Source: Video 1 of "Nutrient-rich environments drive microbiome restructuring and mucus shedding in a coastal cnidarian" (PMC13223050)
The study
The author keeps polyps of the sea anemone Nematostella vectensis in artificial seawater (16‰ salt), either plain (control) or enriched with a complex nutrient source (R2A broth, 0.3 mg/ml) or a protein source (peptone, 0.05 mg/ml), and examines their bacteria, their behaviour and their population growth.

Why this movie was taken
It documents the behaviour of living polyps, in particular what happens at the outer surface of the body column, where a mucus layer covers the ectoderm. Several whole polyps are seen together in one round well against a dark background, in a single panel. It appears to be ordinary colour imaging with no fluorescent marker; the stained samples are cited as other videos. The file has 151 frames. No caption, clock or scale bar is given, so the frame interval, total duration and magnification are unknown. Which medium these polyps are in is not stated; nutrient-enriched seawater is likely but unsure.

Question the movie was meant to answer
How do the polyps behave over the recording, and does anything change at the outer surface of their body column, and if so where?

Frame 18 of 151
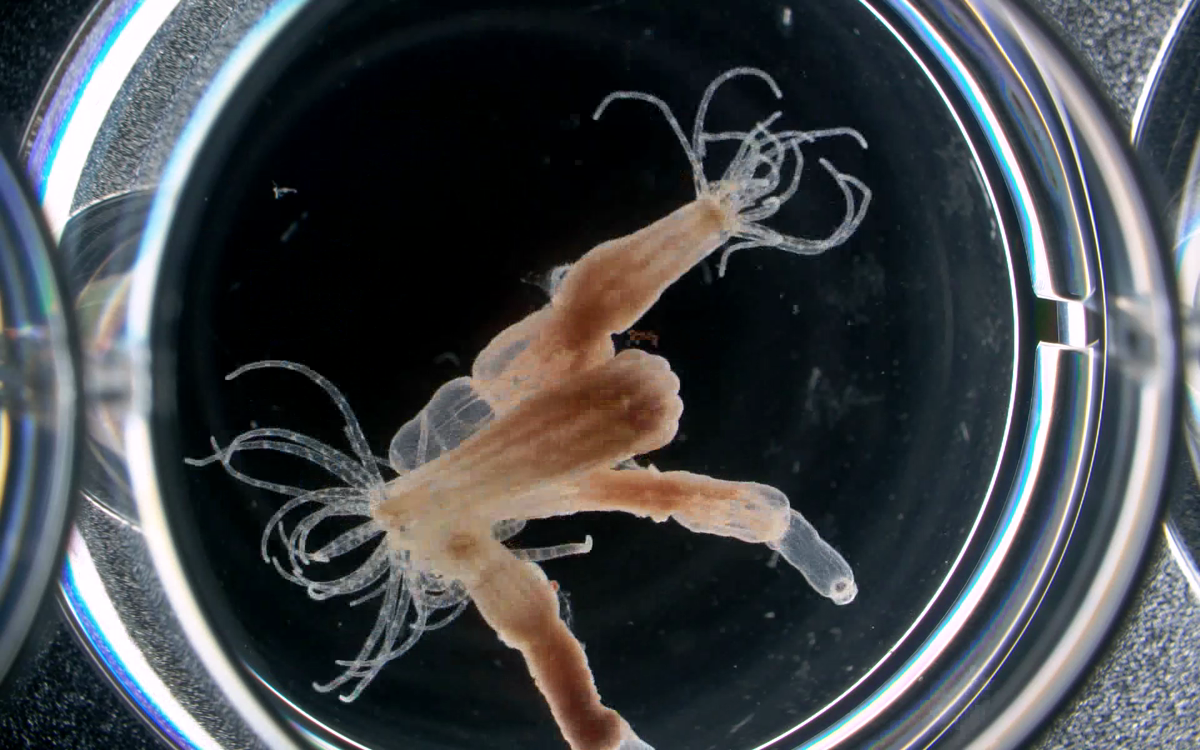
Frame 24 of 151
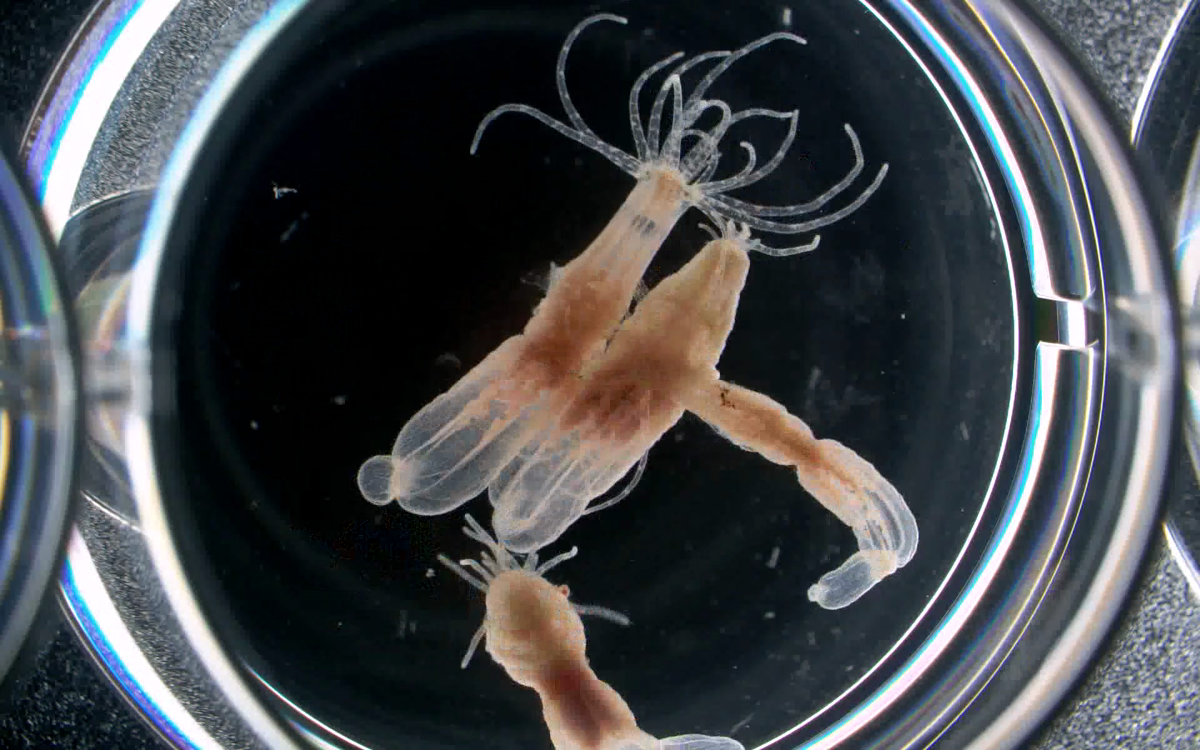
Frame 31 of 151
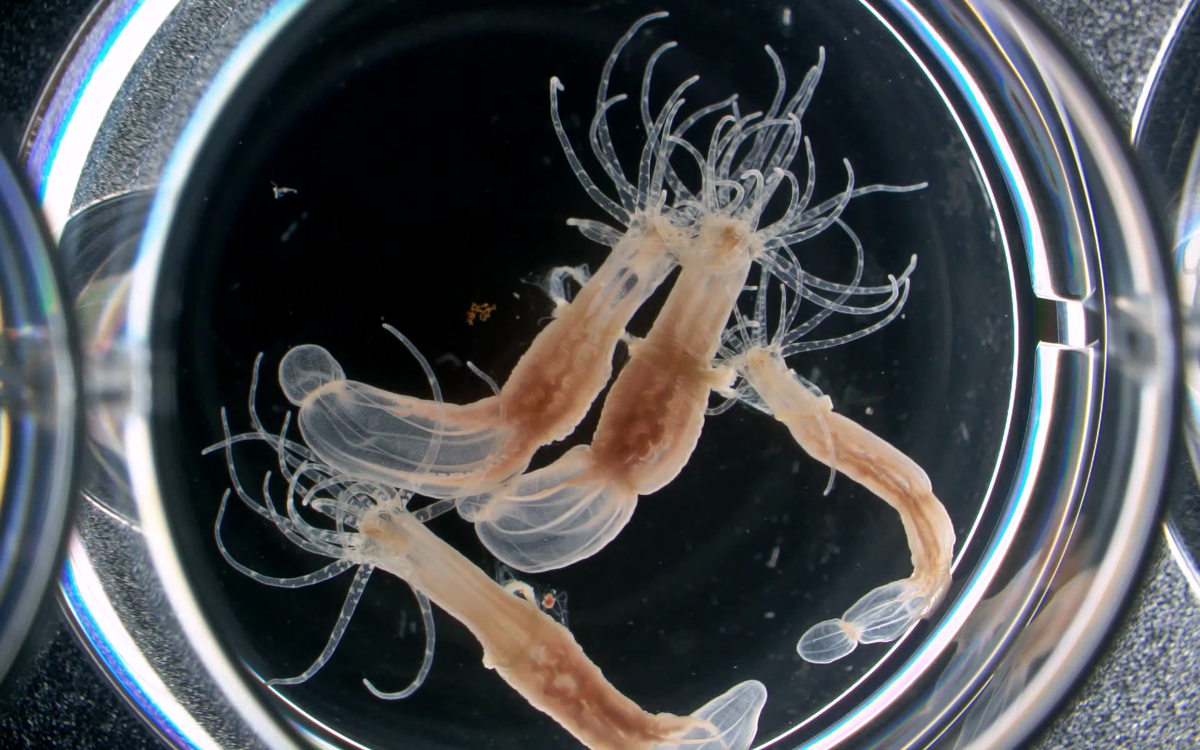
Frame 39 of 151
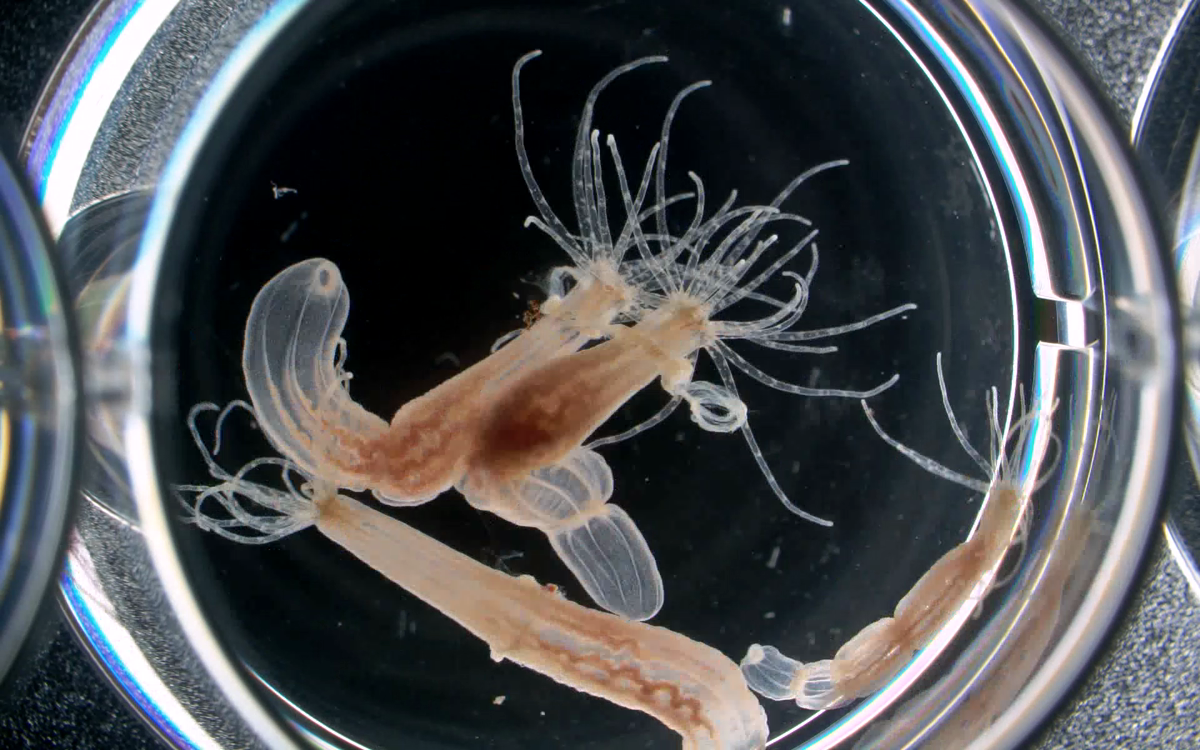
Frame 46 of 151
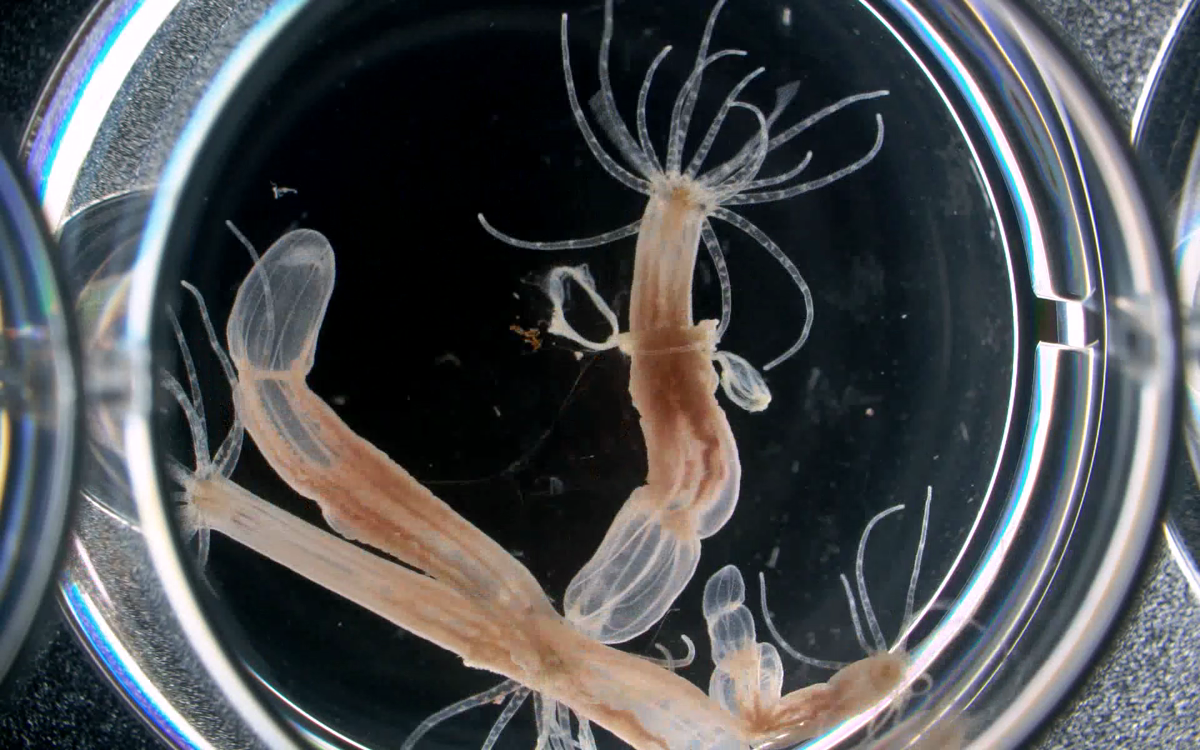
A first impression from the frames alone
A natural marker follows one collar from the living column to the shed ring and suggests it was anchored long before release. Seen: a reddish particle sits on the edge polyp's flank at the collar by frames 18-26, beside the loosened loop at 31-56, at the cuff below the crown at 69, and on the empty ring from 72 to 151. It stays near the same spot in the well throughout, even as the polyp shortens (24), elongates (39-46) and backs away (69-72). It makes a small excursion around 48-59 and then returns. Inference: the ring comes from the column coat, and the coat was already stuck to the floor some 50 frames before release, so the animal slides out of an anchored sleeve. The return hints at an elastic tether.

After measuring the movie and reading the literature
One anemone leaves a floor-tethered mucus ring
A coloured speck stuck to one sea anemone's mucus collar moves far less than the animal's head and then sits on the empty ring, which suggests that this collar was loosely tied to the dish floor before the animal pulled its head out of it.

What cannot be settled comes first. Whether the mucus strands bear load, or are needed for shedding, is untested: it would take cut strands, non-adhesive floors and isolated polyps. The images of Supplementary Figure S1 were not seen, only their legend.

Nematostella polyps here wear a rolled mucus collar that ends as an empty ring. The first reader noticed that a reddish speck marks one collar before and after release. That holds for this one polyp. The speck is clear beside the loop from frame 16, visible at 68-70, and on the empty ring at 74. Gaps remain, so identity across them is inferred.

The speck stays within about 40 px while the crown ranges over about 300 px. It is not rigidly fixed. It shifts up to 45 px between about frames 30 and 57, apparently with the swinging column, and about 12 px on release. Elastic recoil is not shown.

A better sign of tethering is a pale tuft joined to the loop by strands. It keeps its floor position to within one pixel in most clear frames from 39 to 151, and at frame 25. The template missed it at 29-32, so about 30 frames before release is firm and 45 rests on one frame. Floor drift is at most 2 px.

From frame 61 to 69 the foot and speck barely move while the crown retreats about 205 px; the oral section shortens about fivefold (by eye). Sliding and local contraction were not separated.

Four rings were examined in three movies. Three were measured as held before or until release: this one, the middle polyp's (only about 12 frames) and Video 3's arc, which keeps a constant offset from a floor deposit over about 590 frames but may be a piece already shed. Video 2's ring first travels with its polyp and later still drifts about 50 px, so it supports holding only weakly. The crown leaves through the ring in three of four; in Video 3 the foot appears to leave last, which counts against a single route.

The source paper describes rolling, ring formation and oral shedding. In the passages and figures opened I found no floor attachment. Searches of titles and abstracts found none. What is left as new is a floor-fixed tuft joined to a ring still worn, and a crown drawn back through it, in one polyp. Sticky mucus adhering to a dish is unsurprising, and crowding or debris could also hold rings. A loose tether is likely here; its role is untested.

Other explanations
R1. The collar sits at a body level that happens to stay still and nothing holds it. For: it shifts when the column swings; the 45 px excursion. Against: the fixed tuft with strands; Video 3's constant offset over about 590 frames. 0.2 as the whole explanation.
R2. Different red particles before and after release. For: detection gaps at f32-38, most of f40-47 and f71-73; other red-brown debris in the well. Against: same colour, size and place beside the loop at f68-70 and at 74. Identity across the gaps is inferred, not tracked. 0.05.
R3. Elastic tether pulling the collar back (first reader). For: return from (523,613) to (548,591) over f55-64; about 12 px shift on release. Against: by eye the column swings back over the same frames, which explains the return; no regression on local body position was run. Not shown; 0.2.
R4. Held by crowding or older debris rather than the ring's own strands. For: neighbours press on the animal; Video 3's arc lies beside a large deposit. Not excluded; 0.3, compatible with the main explanation.
R5. Camera or stage artefact. Unlikely in the main movie (floor speck within 2 px); field shifts in Video 3 were handled by relative measurement.

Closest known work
Nearest, opened: PMC13223050 (the source). Same: rolled mucus ring, detachment, release at the oral end. Left as new: in this polyp, a floor-fixed tuft joined to the ring before release, and the crown retracting through a nearly still ring.
PMC10264993 (opened by keyword): Nematostella transverse fission by physal pinching in burrowing substrate. Column constriction only; no mucus ring in the passages returned.
Not opened, seen as search results only: PMC4557023, Actinia mucus serving locomotion, structural support and protection, general background; PMC6962252, lasting ceriantharian tubes, a different group. Coral mucus shedding (Glasl 2016) is known here only through the source's citation.

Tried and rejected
Unconstrained redness detection gave many tissue hits; a constrained track left gaps, kept as gaps. One floor-speck template was mis-centred and unusable, and the first tuft template included the ring edge. The tight 'arm' template replaced it but failed at f29-32, 40-41 and 70, partly through occlusion; a second one (arm2) was not specific. The middle-polyp loop template matched mainly at f46-64; later history is by eye. Not run: regression of particle position on local column position; tracking of internal landmarks to separate sliding from contraction; a floor-mark measurement in Video 2. Rejected as unsupported: rigid anchor, sleeve, demonstrated elastic recoil. Of eight searches none returned a report of tethering; they cover titles and abstracts only.

